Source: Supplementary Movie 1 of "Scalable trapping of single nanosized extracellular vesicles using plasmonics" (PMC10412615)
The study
The authors build a chip for handling nanosized particles, such as extracellular vesicles, in liquid. A 120 nm gold film carries circular arrays of nanoholes (160 nm diameter), each array with a hole-free central "void region". It forms one wall of a microfluidic channel 120 µm high, and an a.c. electric field is applied across the channel, perpendicular to the film.

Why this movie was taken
It is the first test of the chip, with test particles and no cells or vesicles. Fluorescently labelled polystyrene beads, 100 nm across, are suspended in the channel and imaged by fluorescence on an inverted microscope with an sCMOS camera; bead signal is bright on dark. Single view, with a regular grid of dark discs, probably the void regions (not labelled). Printed text gives the field state: "a.c. frequency: 3.5 kHz" or "a.c.: OFF". The field was 83,333 V/m and was kept on for about 2 min. No clock or scale bar is seen in the frames checked; playback speed is not stated.

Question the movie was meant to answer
How do the beads behave, and where are they relative to the pattern, with the a.c. field on and off?

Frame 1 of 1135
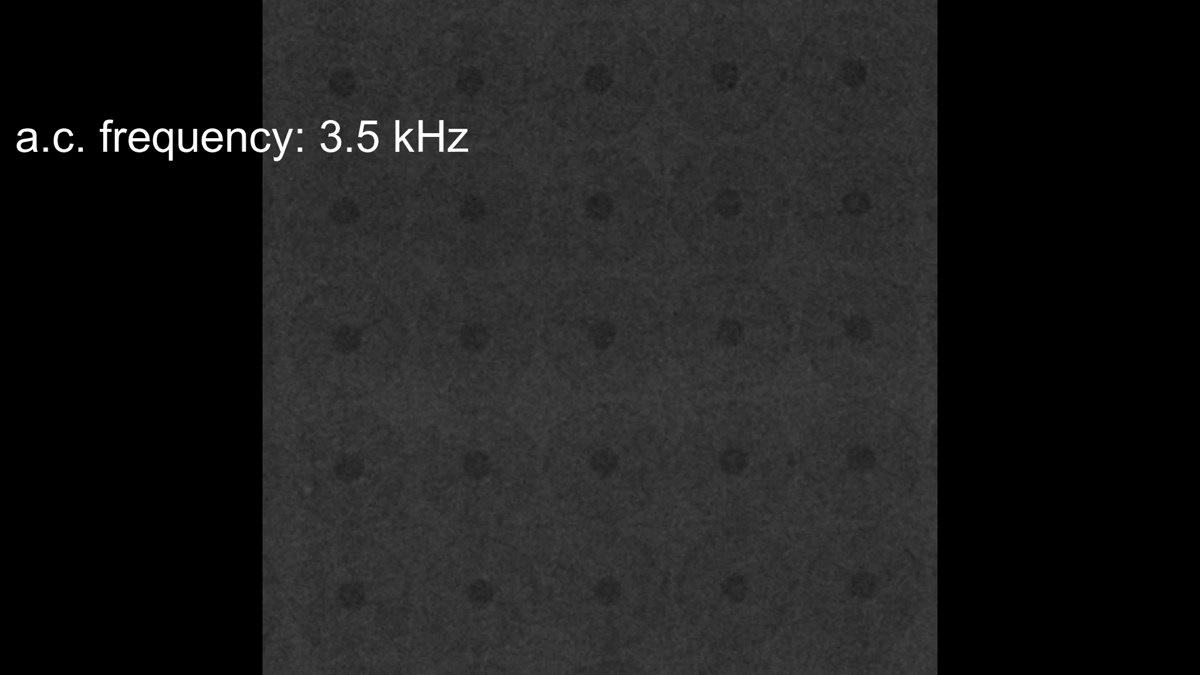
The polystyrene beads are still dispersed through the liquid, with no visible build-up anywhere on the pattern. They stand in for extracellular vesicles: at 100 nm they barely sediment, and in still water they should wander by Brownian motion, diffusing roughly 4 to 5 µm² per second. Random motion alone would take nearly half an hour to carry a bead across the 120 µm channel, so delivering such particles to a chosen spot quickly needs a flow or a force.

The perforated gold wall may supply one. The field corresponds to about 10 V across the channel, and its reversal at kHz rates should average simple electrophoresis to nearly zero. Holes and pattern edges, however, bend the field along the surface, where it can push the ions screening the gold. Because those ions change sign with the field, a steady a.c. electro-osmotic flow can result. Dielectrophoresis could also act, but weakens steeply with particle size. The experiment tests where the beads go under these influences, and whether they stay once the field stops.

The label already reads 3.5 kHz, yet the fluorescence is diffuse and the presumed voids are its darkest places, probably because unperforated gold passes little light. The field has therefore probably only just come on.

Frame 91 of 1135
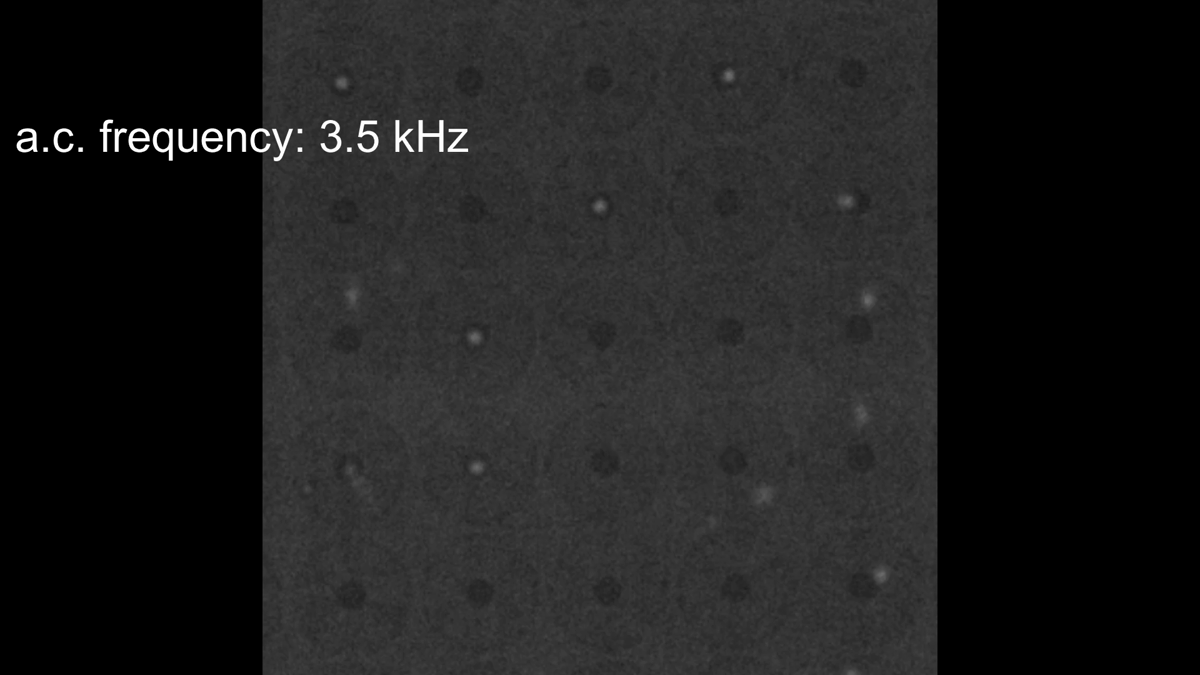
The field is now gathering beads into the hole-free centres, and the travel looks directed rather than Brownian. The first beads come into view as blurred spots or short streaks beside a few voids. They close in from different sides, one from above its void and another from the right, so each void draws from its own surroundings rather than from a single drift across the chip. By now five voids each hold a compact spot near their middle. Two were filled early and have stayed put while other beads still approach.

This pattern fits a.c. electro-osmotic flow along the perforated gold, running inward from all sides. Dielectrophoresis alone would probably be too short-ranged for 100 nm beads several void widths away. Converging liquid must turn upward over the void, so a bead that stays there probably also feels a pull toward the surface. The initial delay probably reflects transport down to the film and into focus. Most voids remain empty, perhaps because beads are sparse.

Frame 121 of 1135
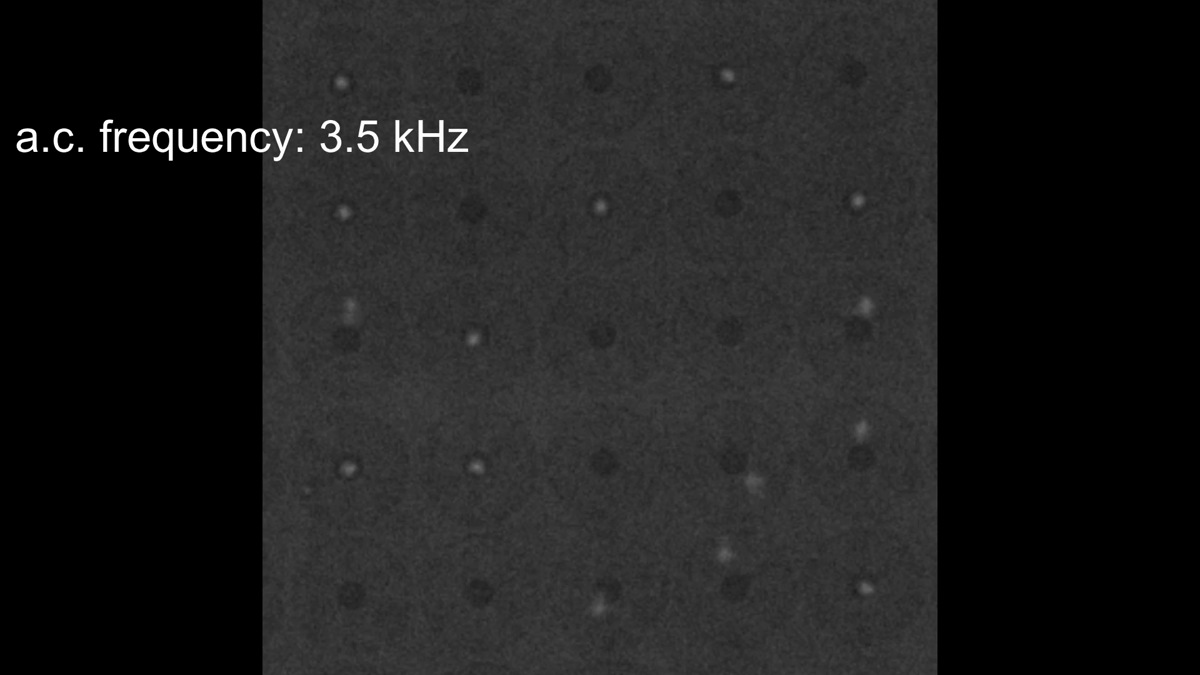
Each array is acting as its own collection basin, and four more voids now hold a bead, making nine. The clearest evidence comes from two beads starting in the gap between vertically neighbouring voids: one creeps up and left to the upper void while the other moves down toward the lower one. A channel-wide drift would have carried both the same way, so this strengthens the case for inward electro-osmotic flow at each array.

Speed varies widely. The two leftmost new captures settle early in the interval, whereas several beads only edge toward their voids, and one barely advances. The blur of the approaching beads is largely travel: their spots are drawn out along the direction of motion, and each bead's total light stays about the same as it sharpens, so the exposure is smearing a moving bead. The bead at the lower-right void sharpens as it enters because it is slowing, as expected if the inward flow weakens toward a central stagnation point. Differences in height above the film may add to the spread in speeds, but the images do not show height directly.

None of the earlier captures is lost, so retention is holding against Brownian motion and any upward flow, though the holding force itself remains unresolved.

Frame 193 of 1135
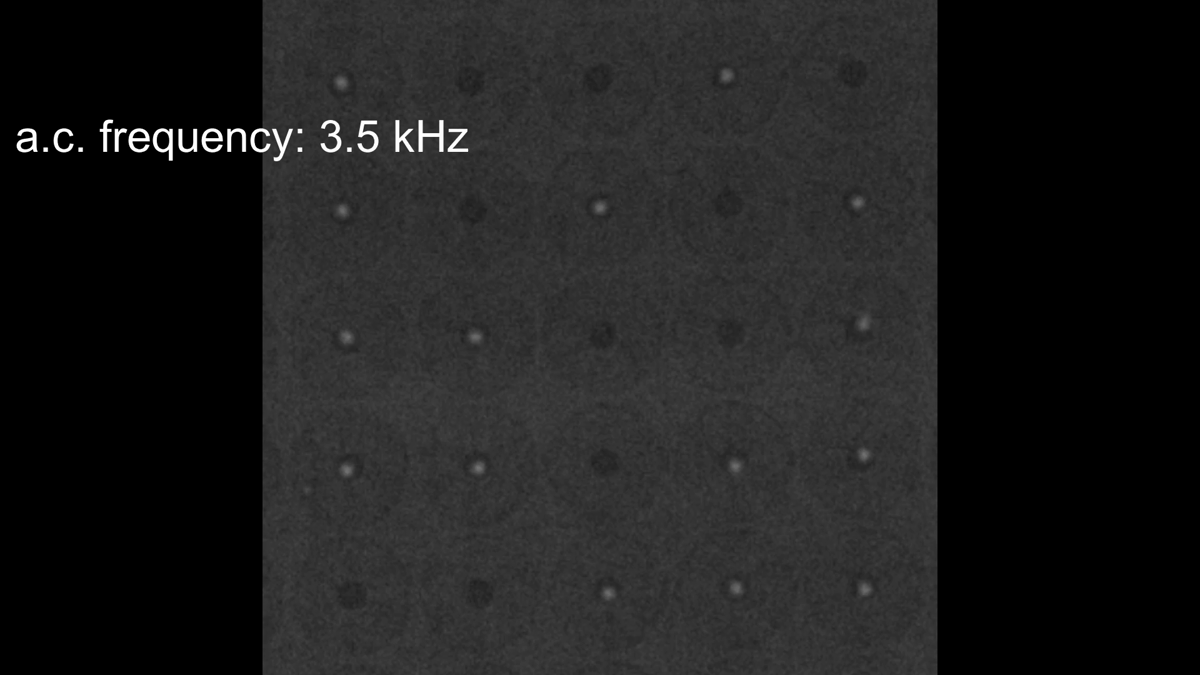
The arrays are finishing the delivery of the beads already in view. Five of the six incoming beads reach their voids, bringing the total to 14 of 25; the sixth, at the right-hand void of the middle row, is still creeping in at the rim. Each enters the void it was approaching, from above, below or lower right, as expected if each array drives its own converging flow.

The late arrivals slow as they close in. The bead entering the fourth void of the fourth row covered about 12 px per new image when it was four or five void radii out, but only about 3 px at the rim, with random steps on top. The bead entering the void below it likewise moves in gradually, without a sudden final jump. This is what a flow converging on a stagnation point should do to a passive bead, and it gives no sign of a short-range pull at the void edge.

No settled bead escapes, so trapping outlasts transport. With no fresh beads approaching, the ten empty voids probably reflect limited local supply rather than failed arrays.

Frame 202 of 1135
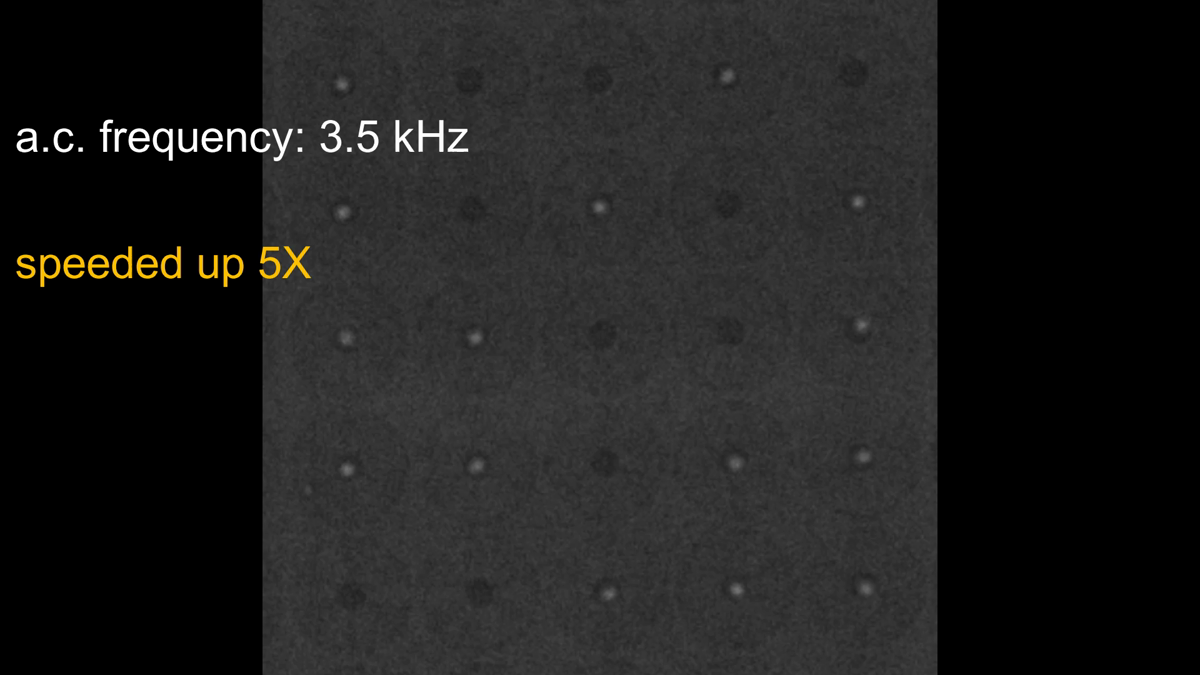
The arrays have moved from collecting beads to holding them. The one bead still travelling, at the right-hand void of the middle row, now shows as a compact spot just inside the rim, bringing the total to 15 of 25. It sits a little off-centre, so it is still settling. The other 14 keep their places. This interval adds only one or two fresh images, too few to tell whether each bead jiggles in a soft trap or is stuck to the gold; a longer record of their positions, or switching off the field, could separate the two.

A faint speck beside the first void of the fourth row has not moved inward, although it lies close to captured beads. It is probably an adhered bead or a film defect, since a free bead there should be carried in.

The movie is now marked as sped up fivefold, so later motion will look faster without any stronger force, and each frame tests retention for longer. The ten empty voids still gain nothing.

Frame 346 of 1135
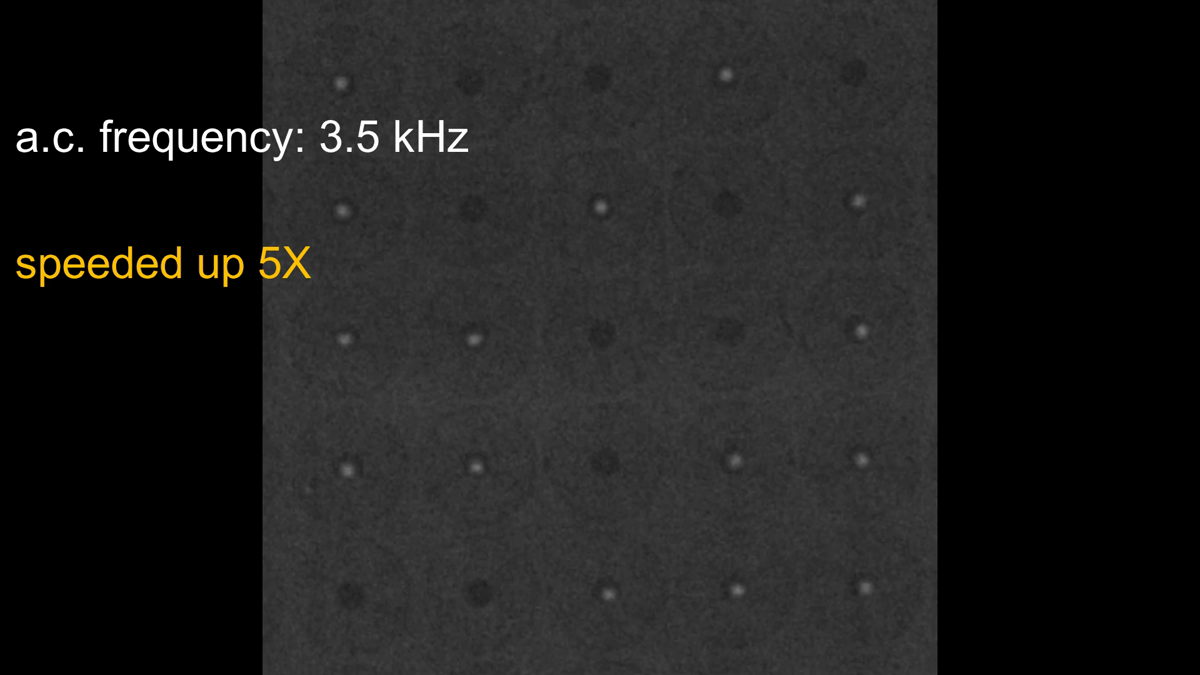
The arrays are now in a holding phase, and the last arrival completes its capture. The bead at the right-hand void of the middle row creeps from just inside the rim to the centre within the first dozen or so frames, by about frame 213, slowing as it goes, and stays there for the rest of the interval. That deceleration again fits converging flow that fades toward a central stagnation point.

All 15 beads remain, through a stretch shown at five times speed. A free bead this small should diffuse several micrometres within seconds, so something confines each one: probably inward flow opposing sideways escape, plus an attraction toward the gold opposing the upward return flow, as proposed for a closely related chip [PMC13002945]. The settled beads are not frozen. Each jiggles by about 6% of the void radius (root mean square), equally in both directions and afresh from one image to the next, which is more than the fixed disc edges or the stationary speck appear to move. That is the motion of a bead in a soft trap rather than one cemented to the film.

No further bead arrives and the ten empty voids stay empty, which again suggests local depletion. The faint speck in the fourth row still does not move, supporting an adhered bead or film defect.

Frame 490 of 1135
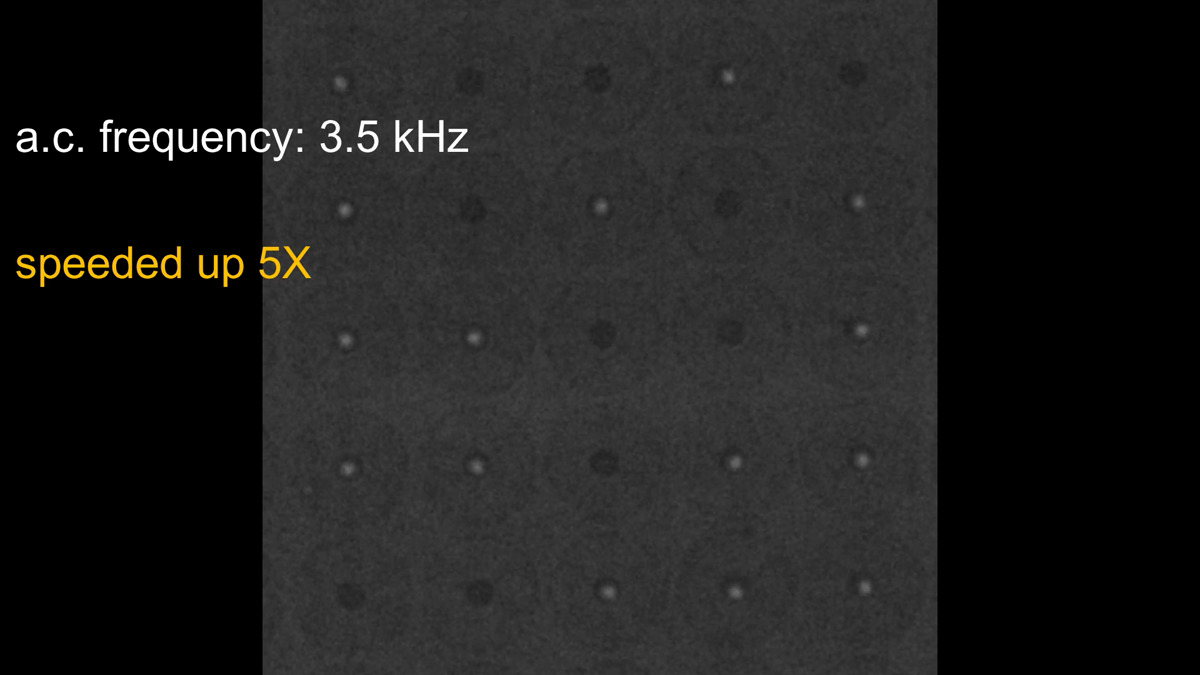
The arrays simply keep holding their beads: all 15 remain in their voids, none leaves, and the ten empty voids gain nothing. Because the movie still runs at fivefold speed, this is a longer retention test than the frame count suggests, and unconfined beads of this size would have wandered away.

No spot brightens steadily, so there is no sign of further beads joining those already trapped, consistent with a depleted local supply. Nor does any spot fade or blur progressively, as a bead lifted from the focal plane by the upward return flow should. Confinement therefore probably acts vertically as well as sideways. The beads go on jiggling within their voids in unrelated directions, by more than measurement error allows and by the same amount in every void, so the traps are alike in stiffness and the beads are probably not fixed to the gold.

Faint larger rings centred on many of the discs probably mark the array edges, supporting the discs' identification as voids.

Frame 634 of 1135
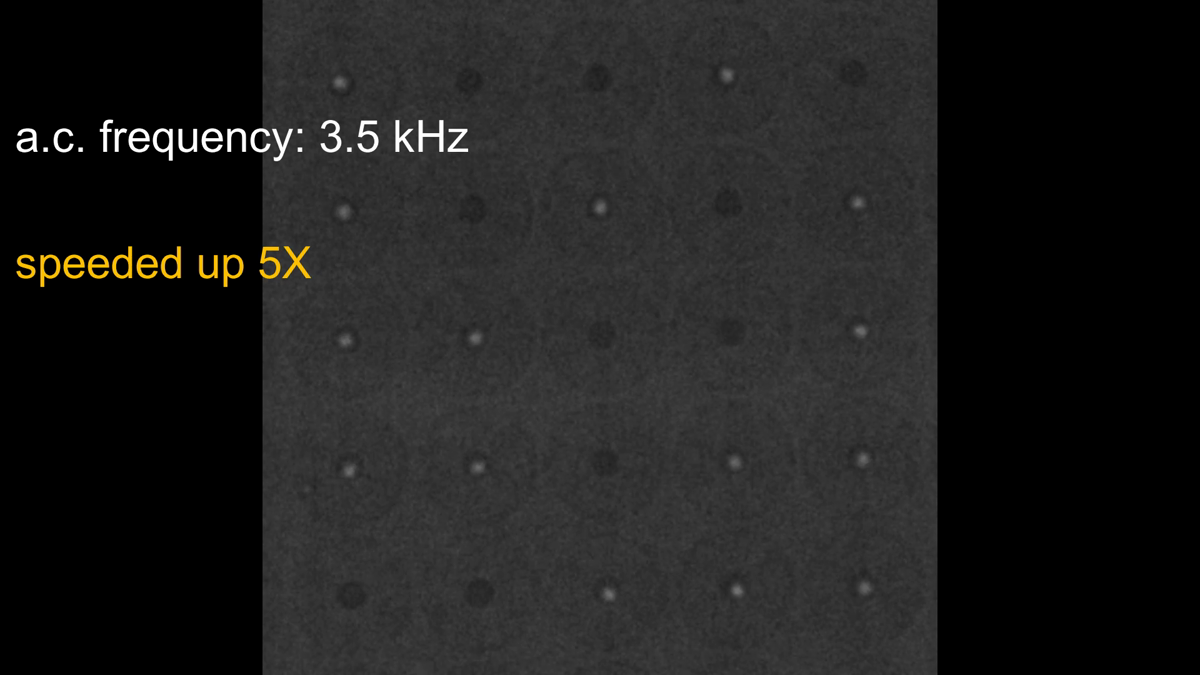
The arrays are still only holding their beads. All 15 stay in their voids, the ten empty voids gain none, and no free bead crosses the gaps, so capture remains limited by supply while retention under the 3.5 kHz field lasts longer.

The settled beads shift back and forth without any progressive drift, as a small bead in a soft trap would, and by clearly more than fixed features of the film do. Inward flow combined with a pull toward the gold therefore remains the probable explanation, and firm sticking fits less well. The spots also keep their brightness to within a few per cent and stay sharp, with no sign of beads lifting away or bleaching appreciably. That matters for the next test: if spots vanish soon after the field stops, release would be a more likely cause than fading dye.

The faint speck beside the first void of the fourth row is still in place, again consistent with an adhered bead or film defect.

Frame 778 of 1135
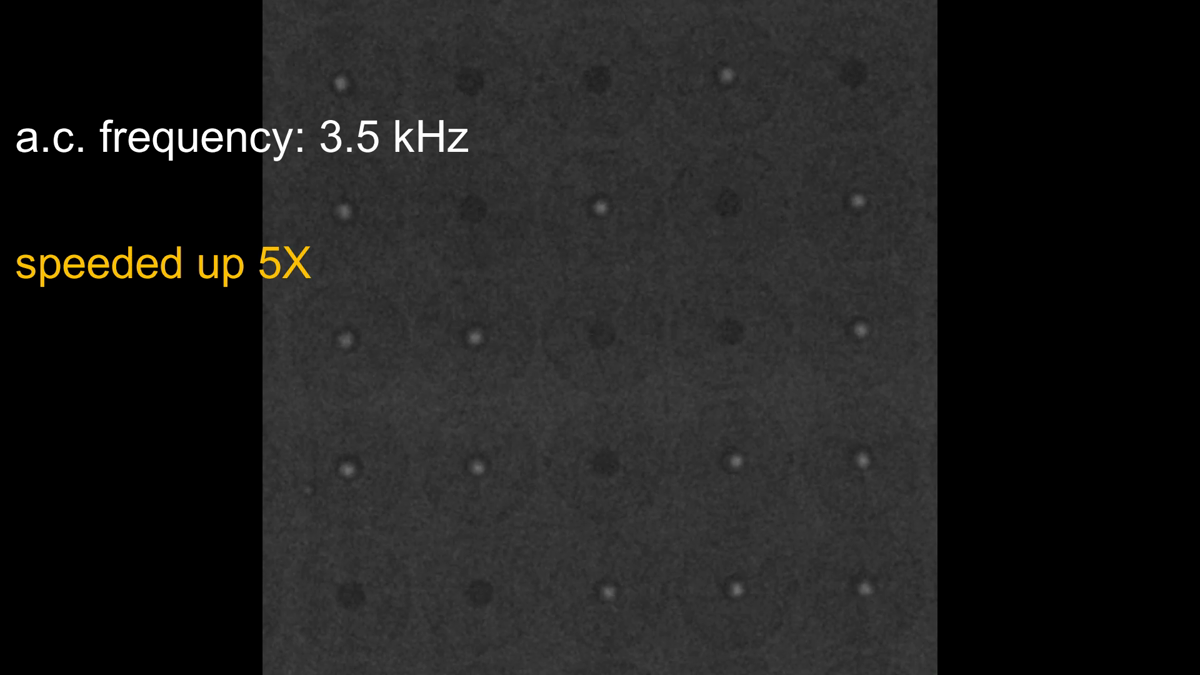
The arrays did not visibly change state: the same 15 voids keep their beads, the other ten stay empty, and no free bead crosses the gaps while the 3.5 kHz field stays on. No bead has moved to a neighbouring void, even where an empty one lies next to it, so each array goes on acting as a separate trap. A long hold without a single loss shows that confinement is strong compared with thermal motion.

The spots match one another in total light to about 3%, and each arrival was seen to come alone, so each occupied void almost certainly holds a single bead. A void holding two should stand out: in another movie of this study, a trap labelled as holding two beads gives close to twice the light of the same trap with one. The beads' small shifts keep reversing from moment to moment and remain larger than those of fixed features, which favours trapping over adhesion. Removing the field remains the deciding test.

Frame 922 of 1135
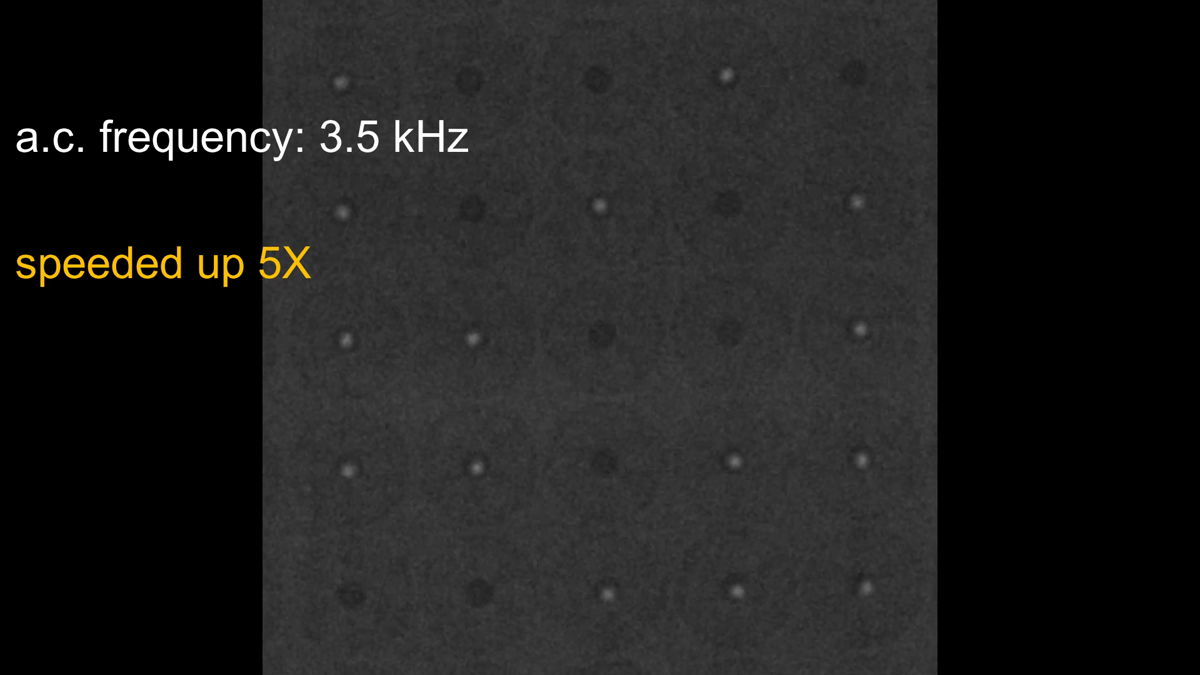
The arrays remain in the holding phase: the same 15 voids keep their beads under the 3.5 kHz field, the other ten gain none, and no free bead appears in the gaps. The beads still jiggle by the same small fraction of the void radius, and their spots show no lasting loss of brightness or sharpness, so neither slow escape nor appreciable bleaching is evident.

Their placement does say something about sticking. All 15 beads rest close to the middle of their voids, although they arrived from different sides. Had they stuck at first contact with the gold, they would probably be scattered toward the sides they entered from. The inward flow therefore probably carried each bead to the central stagnation point while it was still mobile, and the continuing jiggle argues against firm adhesion after centring. Whether the hold is reversible still awaits the field being switched off.

